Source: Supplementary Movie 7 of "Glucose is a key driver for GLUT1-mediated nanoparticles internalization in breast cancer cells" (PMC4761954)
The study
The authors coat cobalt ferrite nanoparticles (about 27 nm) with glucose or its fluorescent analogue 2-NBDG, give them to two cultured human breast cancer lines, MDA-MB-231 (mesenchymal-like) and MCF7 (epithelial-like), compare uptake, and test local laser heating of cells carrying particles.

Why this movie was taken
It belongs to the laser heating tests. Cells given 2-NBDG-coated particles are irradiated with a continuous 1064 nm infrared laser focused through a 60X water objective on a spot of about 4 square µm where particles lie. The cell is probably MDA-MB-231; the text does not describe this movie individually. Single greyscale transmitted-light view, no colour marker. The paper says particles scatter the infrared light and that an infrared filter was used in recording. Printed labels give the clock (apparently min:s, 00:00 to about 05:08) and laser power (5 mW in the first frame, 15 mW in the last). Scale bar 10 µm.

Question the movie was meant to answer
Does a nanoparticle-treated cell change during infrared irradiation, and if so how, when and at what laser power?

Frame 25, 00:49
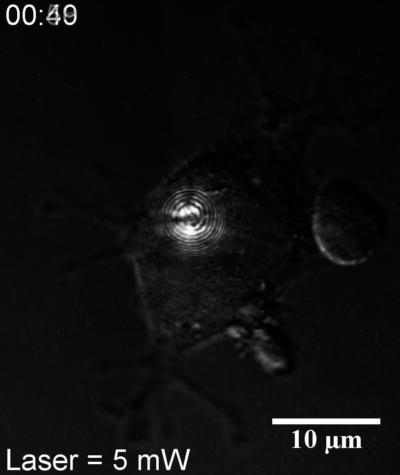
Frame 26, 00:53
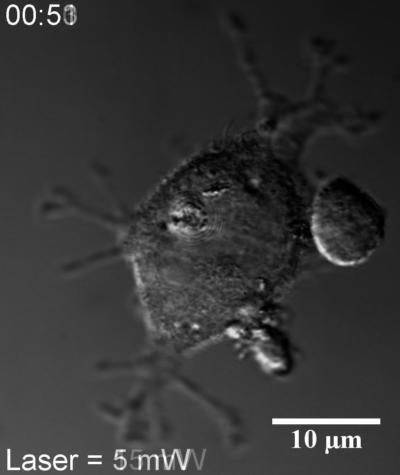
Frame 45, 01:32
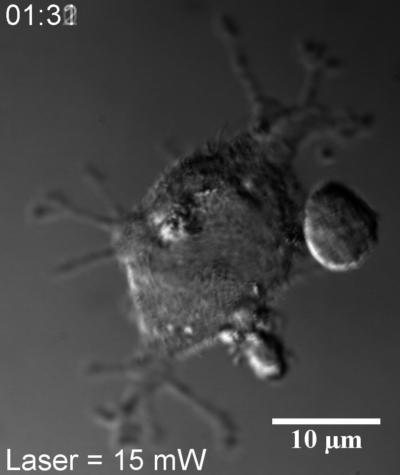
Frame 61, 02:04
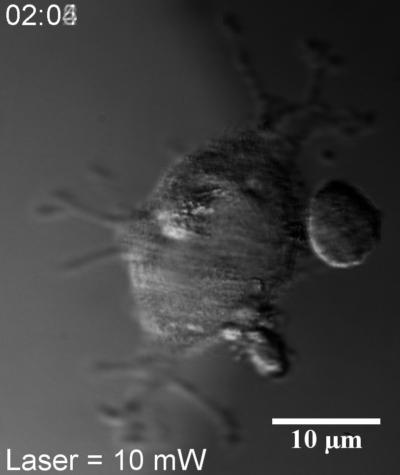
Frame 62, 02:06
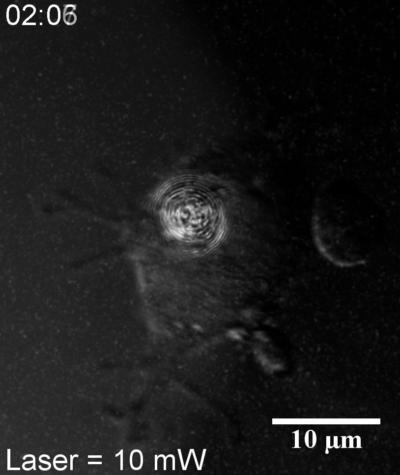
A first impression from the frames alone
Large sharp-rimmed spheres persist for seconds, then shrink and vanish under unchanged 15 mW; the second is shorter-lived. Seen: a dark sphere about 3.3 µm wide is present at 01:00, about 2.5 µm by 01:06 and gone by about 01:17. A second at the same clump is present at 01:43 and gone by 01:50. The label reads 15 mW throughout. Known: an unheated micrometre gas or vapour bubble in water dissolves or collapses far faster than this, so sustained heating must hold it open. A steady beam would be expected to hold or grow a bubble. Inference: each sphere probably degrades its own heat source by dispersing, melting or pushing away absorber, or by losing thermal contact, so heating limits itself. The first collapse coincides with a 0.3 µm stage shift, but the second happens with the cell still. The second sphere needed absorber back at the focus, so the loss is incomplete.

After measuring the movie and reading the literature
Laser-made bubbles in a cell shrink and vanish
In one nanoparticle-loaded cell, two laser-heated bubbles about 3 micrometres wide shrank and vanished within seconds, one during a small stage shift and one with the stage still, and the movie cannot show whether the bubbles cut off their own heating.

The test that matters, a record of laser power and shutter, does not exist here, and there is no particle image from before the bubbles. Whether a bubble cuts off its own heating is therefore untested. What is seen comes from one cell in one movie.

Twice, a dark sharp-rimmed sphere appeared at the particle clump under the focused infrared beam. Both (2 of 2) shrank while the caption read 15 mW. The first fell from 3.3 to 2.4 µm, held there, and was gone by 01:17. The second fell from 3.3 to 2.5 µm and was gone by 01:50. The rim nearest the laser axis stayed fixed while the far rim retreated. These are bubbles seated on the heat source.

The first disappearance, after the plateau, fell in the same interval as a 0.21 µm shift of the whole field; the second came with the stage still (1 of 2). The second bubble appeared just after the stage carried the clump about 1.1 µm back. Aiming explains much of the timing.

The surrounding cytoplasm offers a rough heat gauge. Later, at 5 mW, it is still; at 10-15 mW it moves outward by 1-2 pixels with no bubble. Before the first bubble it is flat for two frames captioned 15 mW, then moves one frame before the bubble appears. The caption may therefore run ahead of the heating. After the second bubble, the surroundings relax inward and do not expand again. Heat at the clump probably fell, but loss of the bubble alone would also give relaxation.

For self-limitation: clump texture changed more than nearby control patches (correlation 0.56 versus 0.67-0.88 after both bubbles) and no third bubble formed in the next frames. Against: the clump did not move beyond controls, heating alone also changes its texture (0.78), and fluorescence, scattering and heating were all still there later. Leaked laser light could not be used as a power meter.

No such bubble was noticed in sampled frames of Movies 4, 5, 6 or particle-free Movie 8 (0 of 4), though short events could be missed. The paper names intracytoplasmic bubbles without dynamics in the passages found. Figures 4 and 7 show none; Supplementary Fig. 8 was not available. The nearest opened paper, PMC7281023, shows similar 1064 nm bubbles on gold film that are stable when lit and vanish at laser-off. What remains new is the setting inside a cell and the shrinkage under a constant label; the cause is open.

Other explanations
1. Self-limiting heat source (first reader). For: both bubbles shrink with the stage still; clump texture correlation with frame 28 falls to 0.67 after bubble 1 and 0.56 after bubble 2, versus 0.76-0.92 for control patches after best alignment; bright vesicle-like structures appear in frames 54-58; no third bubble in frames 54-59 at nearly the stage position of bubble 1. Against: bubble 1 plateaus; the clump's best-fit displacement is only 0-1 px, no more than control patches; heating resumes later, and fluorescence lies 3-4 px from the beam axis, with strong scatter at 04:03. The texture test is not specific: heating alone, with no bubble, cuts clump correlation to 0.78 (frames 104 to 116). Likelihood: ~45% for bubble 2, ~20% for the end of bubble 1, ~50% as a contributor to early shrinkage.
2. Unlogged beam, power or focus change. For: flat heat gauge in frames 27-28 and inward relaxation in 54-59. Against: no log; the leaked-ring test failed to separate power levels, and its value does fall when the bubbles vanish (2.37 to 1.50), but bubble contrast itself may cause that. Likelihood: ~40% for bubble 2.
3. Equilibration of an overshooting vapour bubble or gas loss, for the early shrinkage (~50%; can coexist with 1). Untested.
4. Bubble left focus. Against: distant sharpness is stable in frames 53-58. ~3%. Frame 36 is slightly blurred, so this is less strict for bubble 1.
5. Vacuole, bleb or display artefact: <5%; it reaches full size within one frame at the laser focus.

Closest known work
Nearest opened: PMC7281023. CW 1064 nm, 60X water objective, microbubbles of similar size on porous gold film; low-power vapour bubbles are stable while lit and vanish at once at laser-off. Same: size, optics, abrupt loss. Left as new: the setting (magnetic particles in a living cell) and shrinkage of 2 of 2 bubbles under a label of constant power.
PMC4685194 (opened): nanopillar bubbles, power threshold, size set by heat balance, pinned step-wise dissolution. Differs: no cell; dissolution when heating stops.
PMC9145415 (opened): laser-heated absorbing particles; bubble size follows absorber area at the base. Differs: 100 µm scale, bubbles reach a stable size.
PMC4761954 (source, passages read): names intracytoplasmic bubbles, no dynamics found.
Seen only in search lists: PMC13614413 (vapour bubbles in dye-loaded lysosomes), PMC5054428, PMC10374586 (bubbles and thermocapillary forces).
No hit described an intracellular bubble ending its own heating; the search covered open titles and abstracts only.

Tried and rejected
Withdrawn from my first draft: that nothing moves before bubble 1. The local gauge shows outward motion in frame 29, though frames 27-28 are flat.
Leaked laser rings as a power meter: inconclusive.
Automatic disc detection across movies: not specific.
Intensity centroid as beam centre: unreliable.
Clump relocation: no displacement beyond control patches, but texture changed.
Focus loss: not supported.
Wholesale particle loss: not supported.
Deformation as purely bubble-driven: rejected, as it occurs without a bubble.
A check failed with a code error and gave no data.

